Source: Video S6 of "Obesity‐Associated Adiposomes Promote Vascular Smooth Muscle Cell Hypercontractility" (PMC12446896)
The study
The authors isolate adiposomes (extracellular vesicles released by adipose tissue) from lean and obese people and from mice, and test what they do to small arteries and to vascular smooth muscle cells, including calcium, membrane potential and reactive oxygen species.

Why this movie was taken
It is one condition of a calcium imaging set. A cultured vascular smooth muscle cell (human aortic smooth muscle cells per the methods) is loaded with Fluo-4 AM, a dye that is brighter when intracellular calcium rises, and exposed to adiposomes from an obese donor in solution with 0 mM calcium. Companion movies use 2 mM calcium. Confocal microscope, 40x water objective, 2 frames/s; the printed clock runs 00:01 to 01:45 (read as min:s). The paper describes about 15 s of baseline, then 90 s with adiposomes; the addition is not marked in the frames shown. Left panel: grayscale fluorescence. Right panel: the same field in pseudocolour; its colour scale is not given. No scale bar in the frames shown.

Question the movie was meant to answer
Does the calcium signal in the cell change during exposure to these adiposomes without extracellular calcium, and if so when and where?

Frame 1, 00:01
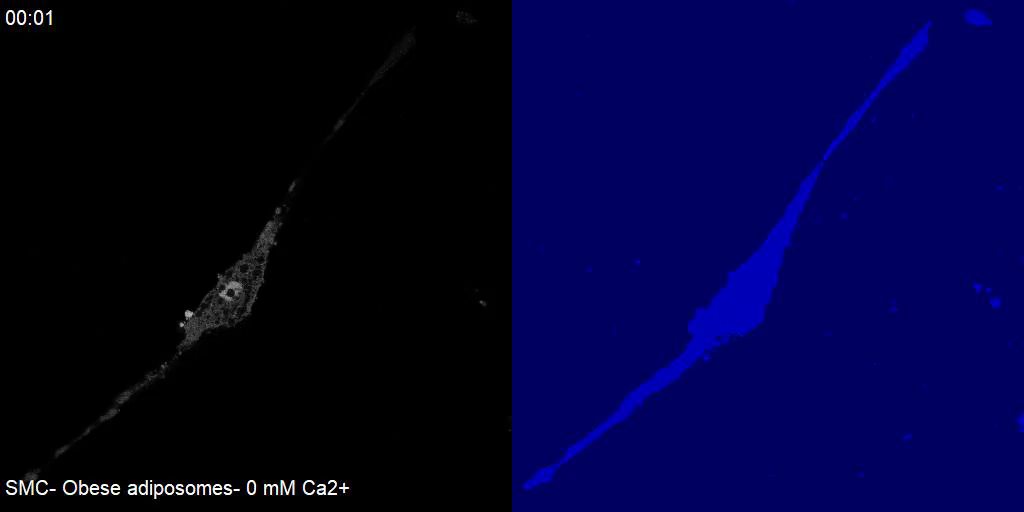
A single vascular smooth muscle cell sits in the calcium-free condition, before the described addition of adiposomes. It has the spindle form of its type, a swollen cell body drawn out into two long, thin processes. Such a cell normally holds free calcium near 100 nM by pumping it out across the plasma membrane and into the sarcoplasmic reticulum. Calcium rises when plasma membrane channels open or when IP3 or ryanodine receptors release the store; it then binds calmodulin, activates myosin light-chain kinase and drives contraction. With no calcium added outside, entry should be largely removed, so a rise after obese-donor adiposomes arrive would point to internal stores.

At 00:01 Fluo-4 is dim along the processes and patchy in the body. Dark round gaps crowd the body, especially beside and below the centre, and are probably vacuoles or lipid droplets that exclude dye. The brighter ring in the centre may be the nuclear region or dye trapped in organelles. Bright spots on the flank could be blebs or debris. These differences need not be calcium differences, because a single-wavelength dye also reports its own amount. The pseudocolour is flat over bright body and dim processes alike, so it is probably scaled to this starting image and says nothing yet about where calcium is high or low.

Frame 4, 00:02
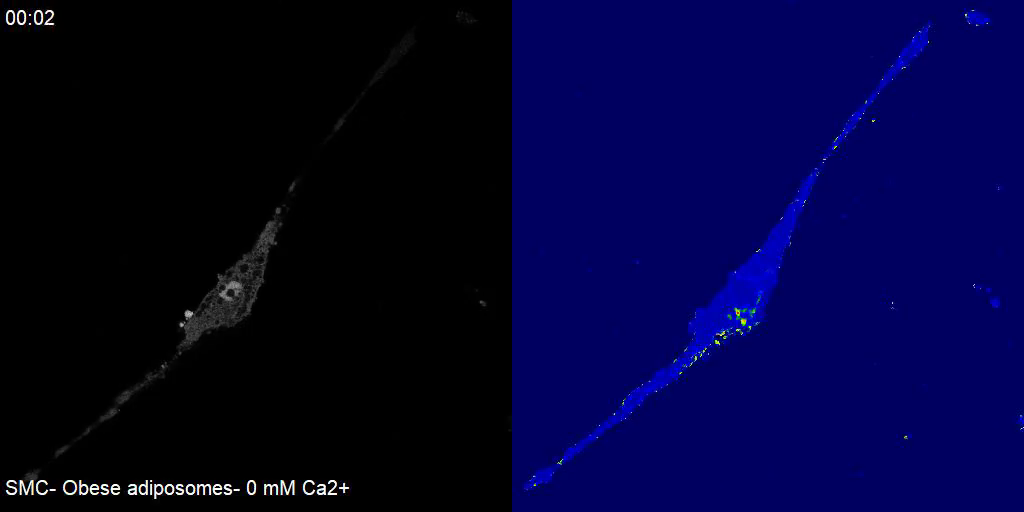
The cell begins to lose dark gaps in its lower body, where dye-filled cytoplasm replaces what excluded it. Specks of high pseudocolour appear first along the lower edge, where the body narrows into the lower process, then at a cluster of sites inside that side of the body. At the inner sites Fluo-4 itself brightens by roughly a fifth in 1.5 s, but these sites started at about half the brightness of the cytoplasm around them, because they lie over the dark gaps. Elsewhere in the body Fluo-4 does not rise.

The pseudocolour therefore probably shows change relative to the first frame, and a formerly dark place gives a large ratio when it fills. The sites persist and grow, whereas calcium sparks in smooth muscle decay by half in about 20 ms (gerbil artery, PMC3170618). Specks also dot both processes and debris outside the cell, which has no store to release from. A small store release in the lower body remains possible, but the described baseline should precede adiposome addition.

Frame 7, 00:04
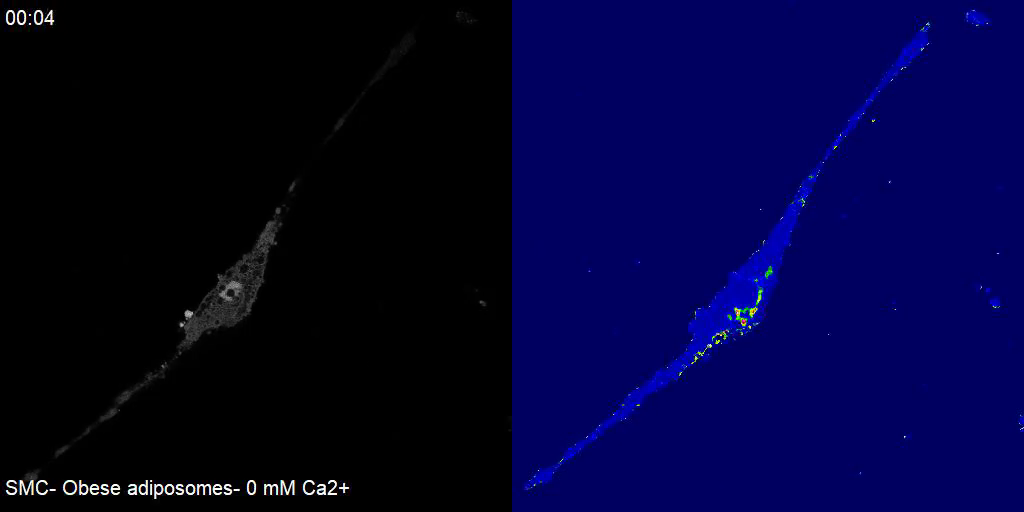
Inside the lower body, the cell goes on losing dark gaps at fixed places, a change that could be mistaken for local calcium release. The same inner spots strengthen over about 1.5 s, then extend as a narrow arc up one side of the central, probably nuclear, region. A separate patch appears and grows nearer the upper process. Fluo-4 at these sites is now about 45% above its start, yet still dimmer than the neighbouring cytoplasm, and the dark gaps there are losing contrast. No front sweeps through the rest of the body or the processes, so this is not a cell-wide wave.

Vacuoles collapsing, moving or leaving the focal plane would let cytoplasm fill those places steadily. If calcium contributes, perinuclear sarcoplasmic reticulum leaking through IP3 or ryanodine receptors is the likeliest source, as little is available outside, and it would be spontaneous because the described baseline is still running. The specks along the cell's edge do not build the same way and fit small changes where the margin is thin and holds little dye.

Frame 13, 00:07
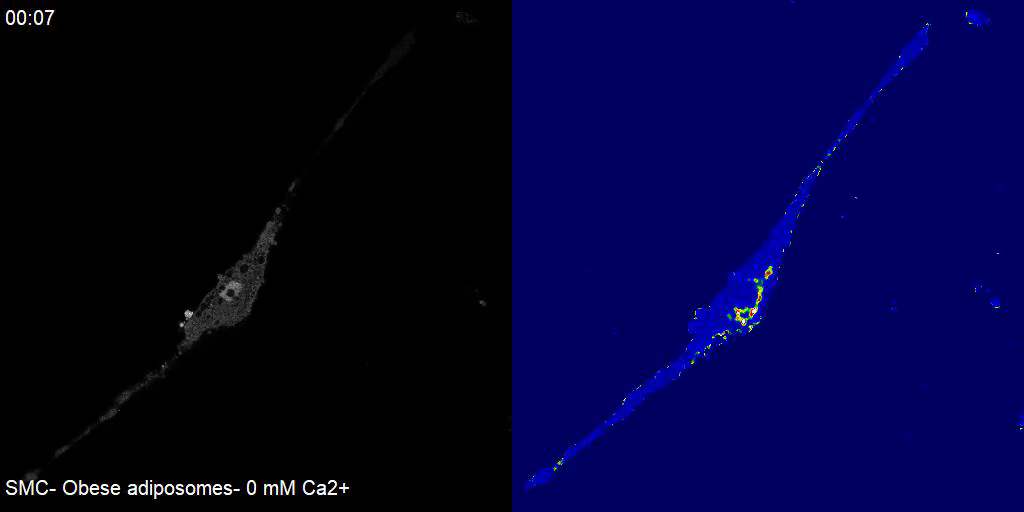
The cell has now replaced most of the dark gaps beside and below its central region with dye-filled cytoplasm. Over about 3 s, the arc, the looped cluster below it and the patch nearer the upper process all intensify steadily, yet barely widen. Fluo-4 there is about 70% above its start and approaches the brightness of the cytoplasm around it, so the lower body looks smooth where it was pitted. Levelling up to the surroundings is what filling gaps should do.

The borders stay sharp, while the rest of the body and both processes do not brighten and have already dimmed by a few per cent. Calcium and Fluo-4 both diffuse, so a leak this sustained should blur into neighbouring cytoplasm within a second or so, unless it is held in an organelle. Other vacuoles, nearer the upper process and along the opposite side, keep their size and sharp edges, so a uniform change of focus does not explain it. I therefore favour store leak less than at 00:04, though weak, confined release remains possible. Specks at the lower margin thin out. With the described baseline still running, this change should not be credited to adiposomes.

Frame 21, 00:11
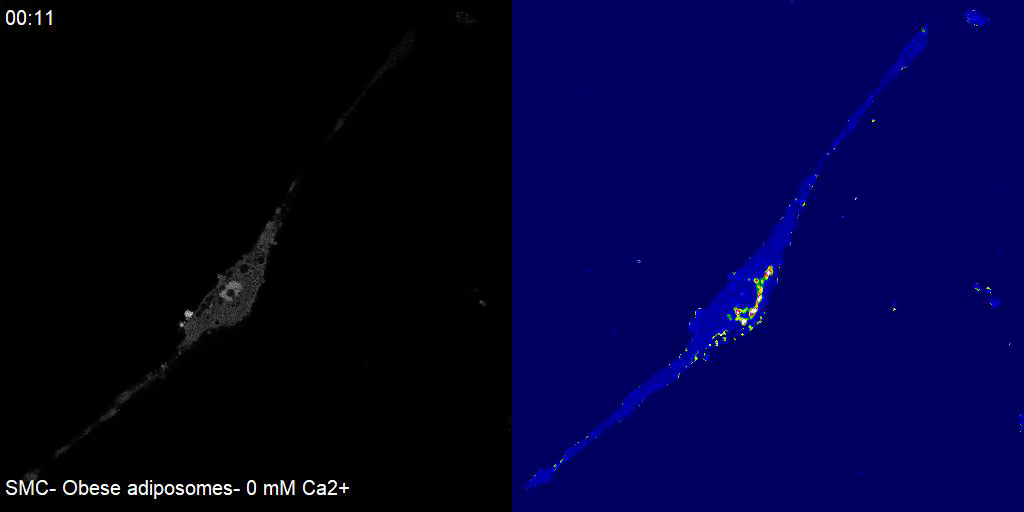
The cell still shows no general calcium rise; outside the changing sites its Fluo-4 is slowly falling, by about 9% in the body since the start and somewhat more in the processes. Bleaching or dye loss would do this, and so would calcium draining from the cytosol in calcium-free solution; the dye alone cannot tell these apart.

Over these 4 s, the arc, loop and upper patch beside the central region keep their places and outlines and climb only a little further. Their Fluo-4 is now close to that of the cytoplasm around them and their dark gaps are gone, so the places that filled are staying filled. A change that has lasted about 9 s without spreading is hard to explain as free cytosolic calcium, which pumps and diffusion would normally disperse, although calcium held within a compartment cannot be excluded.

The specks along the lower flank persist as a looser scatter, but the cell's outline there does not advance, so thin, dye-poor margin is a likelier cause than outward creeping. All of this still falls within the described baseline, so it shows the unstable background against which any adiposome response must be judged.

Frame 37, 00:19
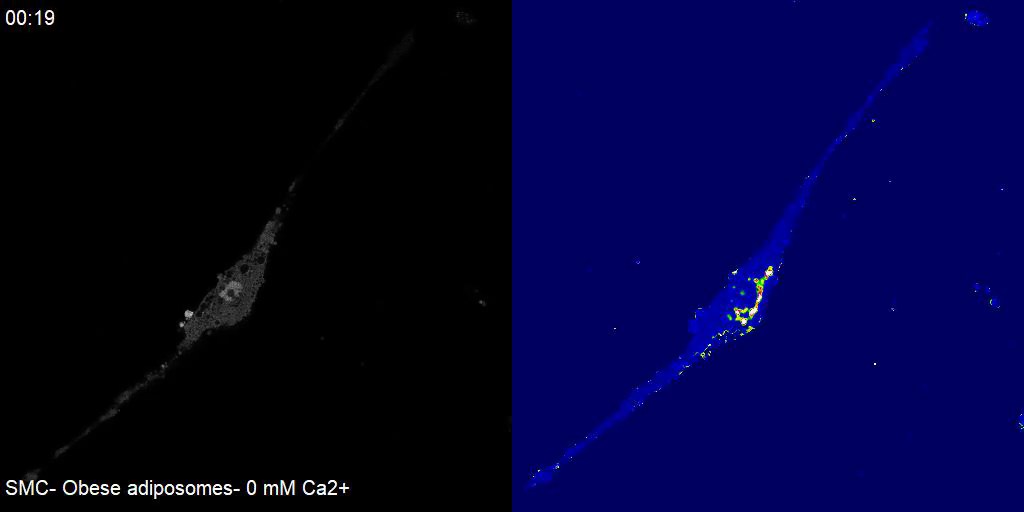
The cell passes the described time of adiposome addition, about 00:15, without an abrupt calcium response. Fluo-4 in the body outside the filled sites continues its smooth fall, now about 13% below the start, with no step at 00:15; a fall already under way cannot be credited to the vesicles. The arc, loop and upper patch beside the central region hold their outlines and rise only slightly further. In smooth muscle, agonists that generate IP3 often release stored calcium within seconds, as a wave or cell-wide rise; none is visible in these first 4 s or so. Vesicles that must fuse or be taken up would probably act more slowly, so a later response remains possible.

A faint new spot inside the central region lies where the dark hole of its Fluo-4 ring is becoming less distinct. The hole brightens while the ring around it does not, which supports dye-filled material replacing a dark gap, though local calcium cannot be excluded. The lower-flank specks become fewer without steady outward progress, as fluctuations at a thin, dye-poor edge would.

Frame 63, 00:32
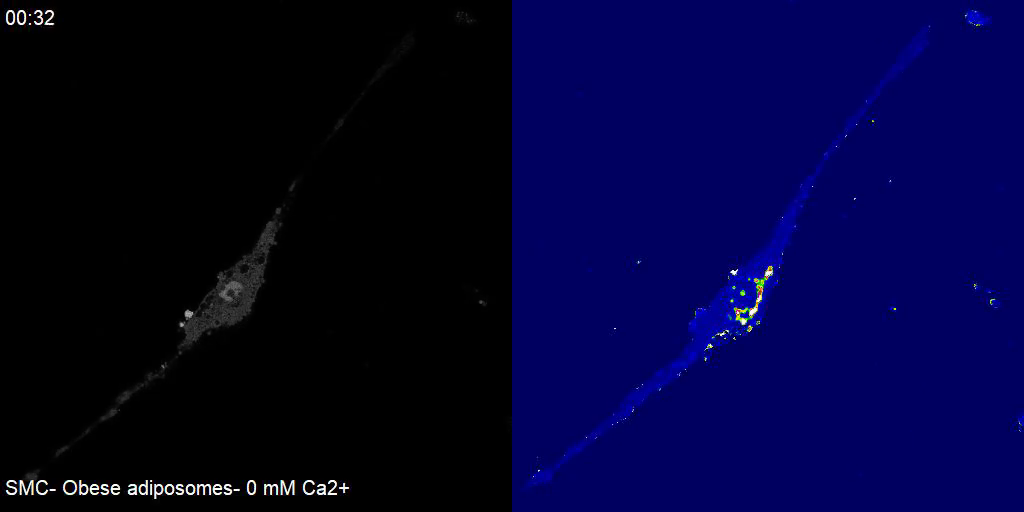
The cell still shows no general calcium response about 17 s after the described addition. Fluo-4 in the rest of the body keeps drifting down, to about 17% below the start, and no wave leaves the sites beside the central region. Their arc, loop and upper patch have reached a plateau, with outlines almost identical at 00:19 and 00:32, so most of their rise came before the adiposomes were due.

Two small spots do strengthen gradually: one inside the central region, where the dark hole goes on filling, and one at the margin on the side opposite the specked flank, where the cell's outline is starting to push out. Neither spreads, so slow organelle or edge movement is the likelier cause, although confined calcium remains possible. The specks along the lower flank only rearrange.

Early, strong store release therefore looks unlikely. The silence could mean that these vesicles do not trigger IP3 or ryanodine receptors, that they act more slowly, or that calcium-free solution has partly drained the store. The slow fall in Fluo-4 would fit calcium loss but equally bleaching, and nothing here tests whether the store is full.

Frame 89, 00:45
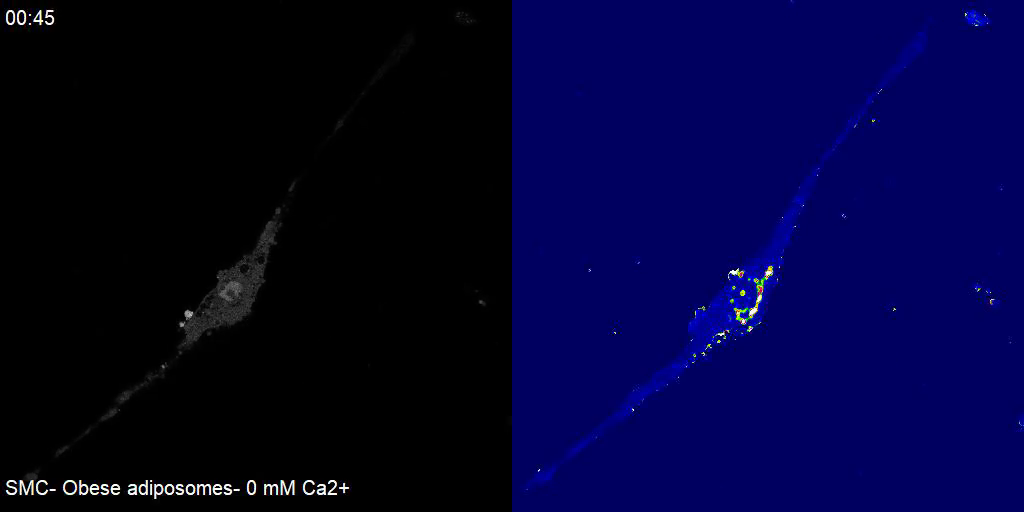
The cell reshapes a small part of its edge while still showing no general calcium rise about 30 s after the described addition. At the margin opposite the specked flank the membrane pushes out as a rounded lobe, and the small spot there becomes a short, curved strip following the new outline. Beside it a vacuole, dark until about 00:35, fills with dye over some 5 s and reaches the brightness of ordinary cytoplasm; this is the second spot, just inside the strip. Both therefore look like dye-filled cytoplasm entering formerly dark space. Calcium release from store just under the membrane could also start here, but should spread inward and fade rather than stay confined.

Fluo-4 elsewhere in the body continues to fall slightly, and the arc, loop and upper patch remain on their plateau. The spindle does not shorten either, which fits the absence of a calcium rise but is weak evidence because cultured smooth muscle cells often contract poorly.

The spot inside the central region strengthens only slightly, and the lower-flank specks merely rearrange. A delayed adiposome effect on cell shape is possible, but this margin was already changing before this interval, so timing does not establish a cause.

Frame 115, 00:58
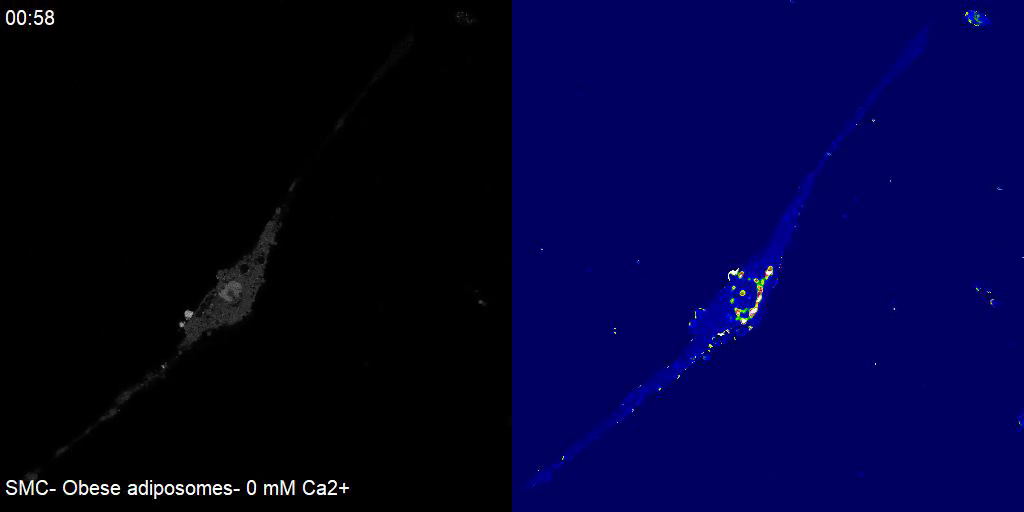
The cell still shows no detectable calcium rise about 43 s after the described addition. Fluo-4 does not brighten in the body or either process, where it has fallen by more than a fifth since the start, and the sites beside the central region keep their outlines. The curved strip at the margin opposite the specked flank has levelled off in brightness, although the lobe beneath it still creeps outward a little. That fits a bulge filling with ordinary cytoplasm better than continuing calcium release under the membrane, which should spread or be pumped away. Specks along the lower flank come and go without building. By contrast, the fragment beyond the tip of the upper process brightens gradually; as it seems separate from the cell, this gain need not involve the cell's stores.

A delayed response to the adiposomes has therefore not appeared, at least as a wave or cell-wide rise. Slow store loss remains possible: calcium leaking from the sarcoplasmic reticulum could be extruded by plasma membrane pumps as fast as it escapes. In many cells, emptying the store opens Orai channels through STIM1 (PMC8932232), though fully differentiated vascular smooth muscle shows little such entry (PMC8947769). With little calcium outside, it would stay hidden here.

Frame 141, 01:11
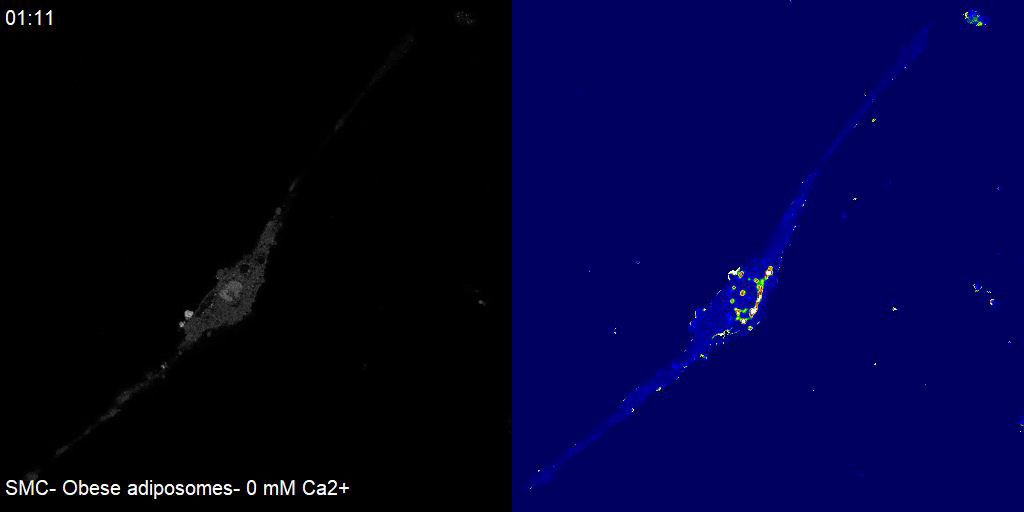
The cell still shows no detectable rise in cytosolic calcium about 56 s after the described addition. Fluo-4 stays dim in the body and both processes, now falling only very slowly, and the arc, loop, inner spots and curved marginal strip all hold their places without spreading. No wave starts from any of them, so a delayed, large release from the sarcoplasmic reticulum has not appeared.

Specks now dot the edge of the upper process a little more often. Most flicker from one moment to the next, and they do not travel along the process. The process as a whole does not brighten and neither it nor the body moves detectably sideways, so a shift of the whole cell is not the cause. Its thin edge holds very little dye, where a tiny gain or noise can give a large apparent ratio. The fragment beyond the tip goes on brightening while the cell does not, which again shows that this signal can rise without a cell-wide response.

The continued silence fits adiposomes that do not strongly open IP3 or ryanodine receptors in this cell. It still cannot distinguish that from a depleted store, or from a slow leak matched by extrusion.

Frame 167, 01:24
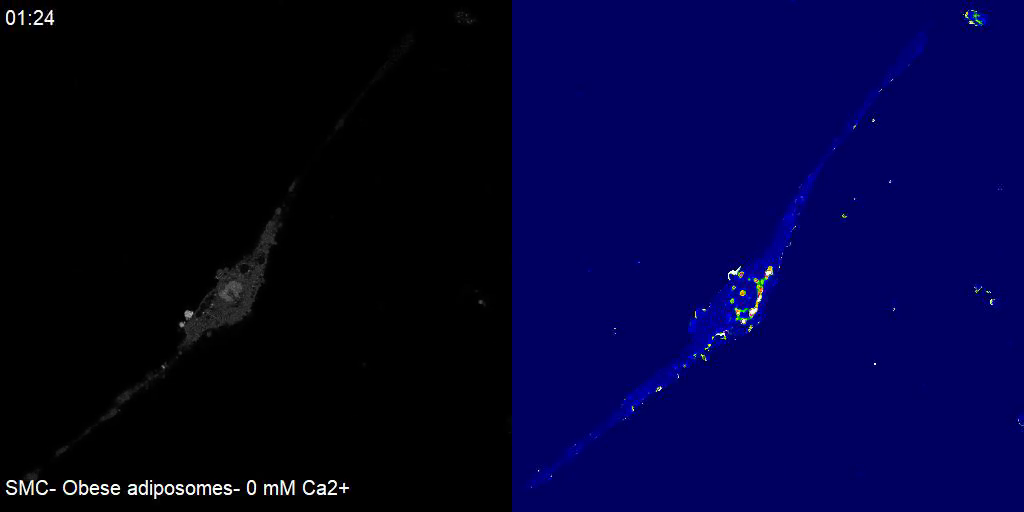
The cell still shows no detectable rise in cytosolic calcium about 69 s after the described addition. Fluo-4 stays dim in the body and both processes, and the arc, loop, inner spots and curved marginal strip are essentially unchanged. A store release feeding these sites for more than a minute should have spread or been cleared by pumps, so they continue to look like places where structures moved and cytoplasm filled in, with compartment-held calcium the remaining alternative.

The root of the lower process gains and loses specks along its edge without a travelling front, but a minority now stay put, including a small site on the process where Fluo-4 has roughly doubled from a very low start. A slight local bulge of the membrane would probably do this, since Fluo-4 in the process as a whole does not rise. The fragment beyond the upper tip also keeps brightening rather than merely flickering.

A slow response large enough to raise calcium throughout the cell is now less likely within this recording. Without a later agonist or ionophore, the cell's capacity to respond remains untested in these frames.

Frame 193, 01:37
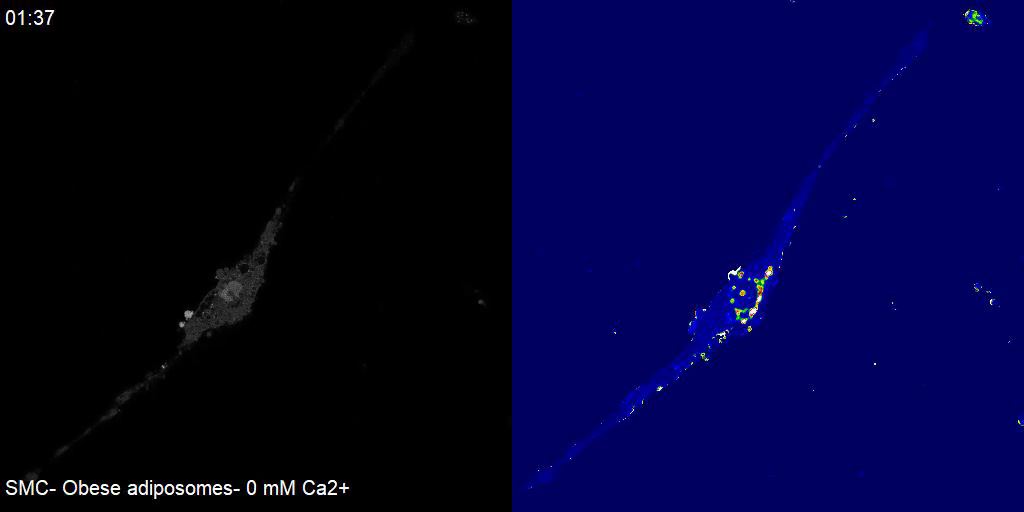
The cell still shows no detectable rise in cytosolic calcium about 82 s after the described addition, with little of the recording left. Fluo-4 does not brighten in the body or processes and lies about a quarter below its starting level in the body. The arc, loop, inner spots and marginal strip keep their places and outlines. Many specks along the lower flank and both processes flicker, but those at the root of the lower process increasingly hold their positions, and the site there goes on brightening slightly. They stay confined to thin, dye-poor edge and start no front, so small changes of the margin explain them better than new release sites. The fragment beyond the tip of the upper process has brightened further, by roughly a third since the start, while the cell dimmed.

The cell's largest sustained changes had mostly formed before the adiposomes were due, so they are poor evidence for a vesicle effect; the later edge changes are small and local. A very small, slow rise could still be hidden by the fall in Fluo-4, if bleaching or dye loss causes it. Any effect of these adiposomes that needs calcium entry would also be missed here; comparison with cells in 2 mM calcium would be needed to test that.

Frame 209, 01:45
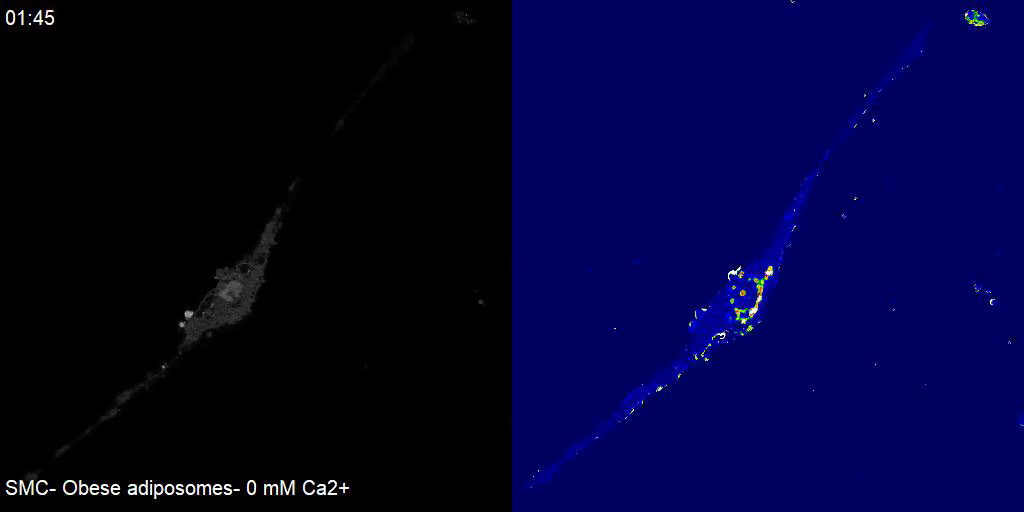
The cell reaches the end of the recording, about 90 s after the described addition, without a detectable wave or cell-wide rise in cytosolic calcium. Over these last 8 s Fluo-4 stays level in the body and processes, about a quarter below its start in the body, and the arc, loop, inner spots and marginal strip hold their places. The specks along the lower flank rearrange, those at the root of the lower process persist, and the fragment beyond the upper tip stays brightened.

In this one cell, obese-donor adiposomes therefore did not visibly trigger large release from the sarcoplasmic reticulum. The main perinuclear changes began within seconds of the start and levelled off early, once their Fluo-4 matched the cytoplasm around them. The marginal lobe and one inner spot grew mostly after 00:15, so a small vesicle effect there cannot be excluded, though slow structural shifts fit their confinement better. This timing rests on the described baseline, as the addition itself is unmarked.

The result is compatible with a response that needs calcium entry, but equally with no response or an empty store. The 2 mM calcium movies and a store-release control would help separate these.

